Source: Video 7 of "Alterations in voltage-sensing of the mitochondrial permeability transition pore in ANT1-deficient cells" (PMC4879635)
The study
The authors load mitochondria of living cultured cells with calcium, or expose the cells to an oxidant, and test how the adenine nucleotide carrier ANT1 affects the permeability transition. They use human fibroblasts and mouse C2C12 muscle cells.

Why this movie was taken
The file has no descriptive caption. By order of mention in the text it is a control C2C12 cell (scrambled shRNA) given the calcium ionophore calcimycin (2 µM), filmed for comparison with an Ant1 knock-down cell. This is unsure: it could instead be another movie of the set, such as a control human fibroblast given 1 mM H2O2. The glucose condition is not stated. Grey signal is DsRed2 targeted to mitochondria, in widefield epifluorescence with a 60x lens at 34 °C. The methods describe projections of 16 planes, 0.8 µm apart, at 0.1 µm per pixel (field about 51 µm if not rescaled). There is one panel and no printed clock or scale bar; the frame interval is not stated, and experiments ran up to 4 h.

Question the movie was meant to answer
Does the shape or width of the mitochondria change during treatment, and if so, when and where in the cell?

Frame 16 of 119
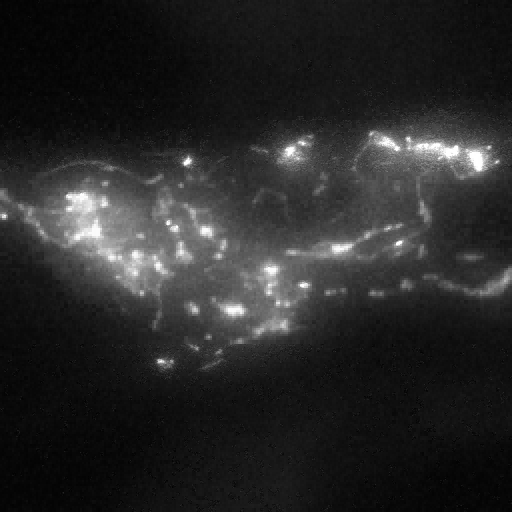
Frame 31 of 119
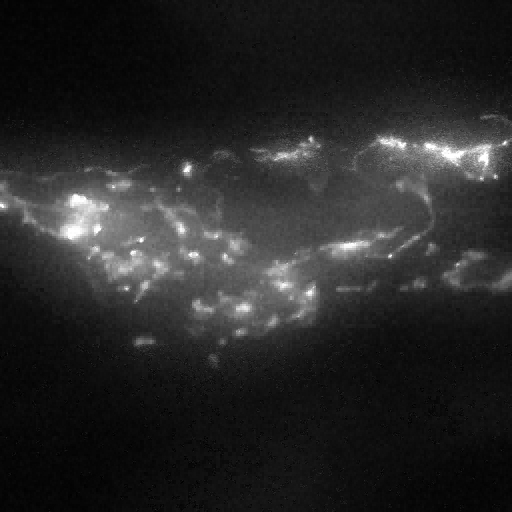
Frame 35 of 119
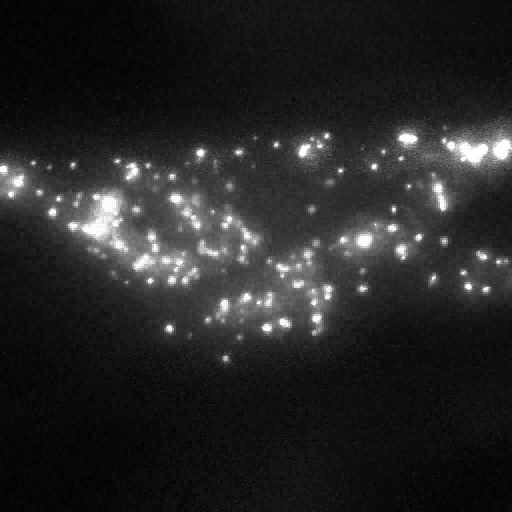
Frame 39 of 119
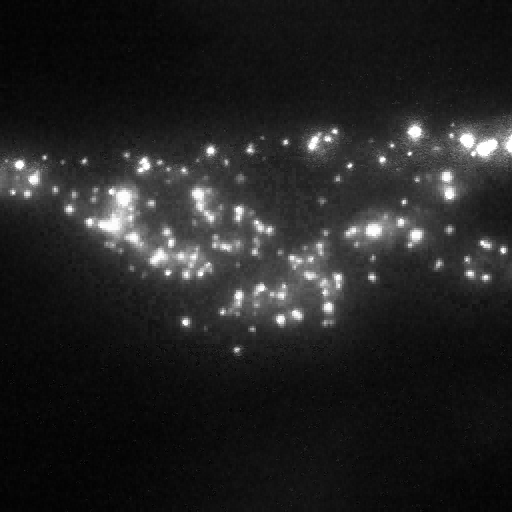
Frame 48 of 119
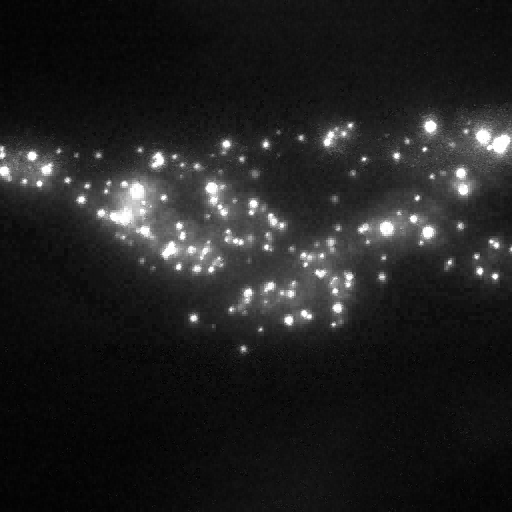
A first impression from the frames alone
Near-synchronous thread-to-sphere collapse with stragglers mostly at the far end. In the frames, the network is still thread-like at frame 31 and almost all round bodies by frame 34. The rod that was the far-side arc and an oblong body at the nearby edge persist at frames 34-35 and are round by frame 38. A few streaks also remain on the upper edge at frame 34. Inference: a shared cytosolic trigger, probably calcium if calcimycin was used, meets local thresholds or travels along the cell. The sampling is too coarse to tell a fast wave from scattered thresholds, and shape does not report pore opening.

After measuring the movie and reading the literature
Mitochondria round up together; far-end delay uncertain
In one cell 99 of 127 tracked mitochondrial bodies took on their final round form within three movie frames; late ones were over-represented on the far side but not mostly there (9 of 19), and the paper already shows this cell's collapse, as a fibroblast given hydrogen peroxide and not a muscle cell given calcimycin.

What is missing comes first. This movie has no calcium, voltage, ROS or calcein signal, no inhibitor and no untreated control, so trigger and pore opening are untested. The far-end claim gives mixed results in this one cell.

The movie is not the C2C12 calcimycin control. Figure 5A,B shows the same cell, labelled a fibroblast given hydrogen peroxide; another file matches the C2C12 cell of Fig. 6B. The idea of calcimycin-driven calcium loses its basis here.

The collapse is real. Threads persist to frame 32 and frame 34 is nearly all round. Of 127 tracked bodies, 99 reach their half-change at frames 33-35. The paper shows this cell before and after and plots such a fall in thinness ratio as its readout of permeability transition.

The far-side arc is a true straggler: a rod at frames 34-36. It then necks and becomes two neighbouring spheres by frames 37-40. This is one body in one cell.

Are late bodies mostly at the far end? No: 9 of 19. They are over-represented there, 9 of 28 far bodies against 10 of 99 others, about p=0.01 by a hand-worked chi-square that ignores neighbour dependence and uses a cut-off picked afterwards. Against a gradient, the rank test (p=0.17), correlation with position (p=0.077) and clustering (p=0.09) are non-significant, as is a stricter timing measure (p=0.40). The elongated-object count cannot decide, since 12 objects still count as elongated when all is round.

Nor is size dependence established. Late half-change goes weakly with brightness (p=0.029), but the stricter measure does not (p=0.29), and crowding also correlates. A likely codec keyframe at frame 37 adds doubt.

Collapse repeats in 4 of 5 other movies opened; the fifth could not be scored. Timing is spatially clustered in 2 of those 4, most clearly in other3, where a process rounds before the opposite part, and in other1, where outer bodies go first. So spatial order can occur in this assay. None of these is another H2O2 cell.

I commit to an ordinary reading at about 0.6 for the stragglers: slow finishers or imaging overlap in a reported swelling event. A gradient or wave keeps about 0.25, and one faster than the frame interval cannot be tested. Light damage is also open. Nearest opened papers are the source itself, H2O2 mitospheres in other cells and beading under tension. Left over is single-body timing. Raw stacks with pre-collapse size and a spatial permutation test would settle it.

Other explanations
1) A spatial gradient or wave (Ca2+ or ROS). For: 9 of 28 far v 10 of 99 other bodies late; clustering in other3 and other1, so such order can occur in this assay and my measure can detect it. Against: in this cell Moran p=0.09, x p=0.077, rank p=0.17. A wave faster than one frame is untestable. About 0.25.
2) Calcimycin-loaded calcium as trigger in this movie. Against: Fig. 5A,B labels this cell H2O2-treated. Under 0.05. A secondary calcium rise under H2O2 is untested.
3) Imaging: overlap, blur, a codec keyframe at f37, tracking loss as the cell moves. For: density correlation, 18-frame steps, 12 'elongated' objects still counted at f45. Against for the rod: it is isolated and its necking is visible. About 0.4 for many other late times; overlaps with the main explanation.
4) Drp1 fission into mitospheres, reported for H2O2 in other cells. Untested here; about 0.1.
5) Light damage. No unilluminated control; untested, about 0.1 as a contributor.

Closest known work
PMC4879635 (opened): nearest; same cell, same collapse. Left as new: timing of single bodies and the rod's split into two, one example.
PMC5320486 (opened, passages): H2O2 makes spherical, hyperpolarized, Drp1-dependent mitospheres in neuroglioma cells and neurons. Same oxidant and end shape; other cells and a proposed fission cause.
PMC8942278 (opened, passages): pulled tubules bead and later separate; cites calcium overflow or membrane rupture as other causes. Similar geometry; different trigger, and milliseconds to seconds.
Abstracts only, not opened: PMC7519669, PMC2813265, PMC3150422 (ROS-induced ROS release and depolarization waves); PMC11853634 (phototoxic pearl-necklace mitochondria in fibroblasts).

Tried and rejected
A check: one global registration with a +-6 px search, n=151; x rho=0.12, p=0.13; Moran p=0.058 (t50). Replaced by chained tracking because the cell moves; same direction, also non-significant. t85 dropped because it straddles the likely keyframe at f37. My TR-like ratio is dominated by 18-frame steps and not used for timing. A check gave no output, repeated as a check. The elongated-object test is near its floor at f35-36. My earlier statement that no other movie supports spatial order was too strong and is withdrawn. Not run: mixed or block-permutation test of the far-side excess, a far-end test in other movies, and pre-collapse size of each body; no analysis was added for this revision beyond the hand-worked chi-square. Frame interval was not found; 1.5-2.5 min is a guess from figure axes, so no speed is claimed.

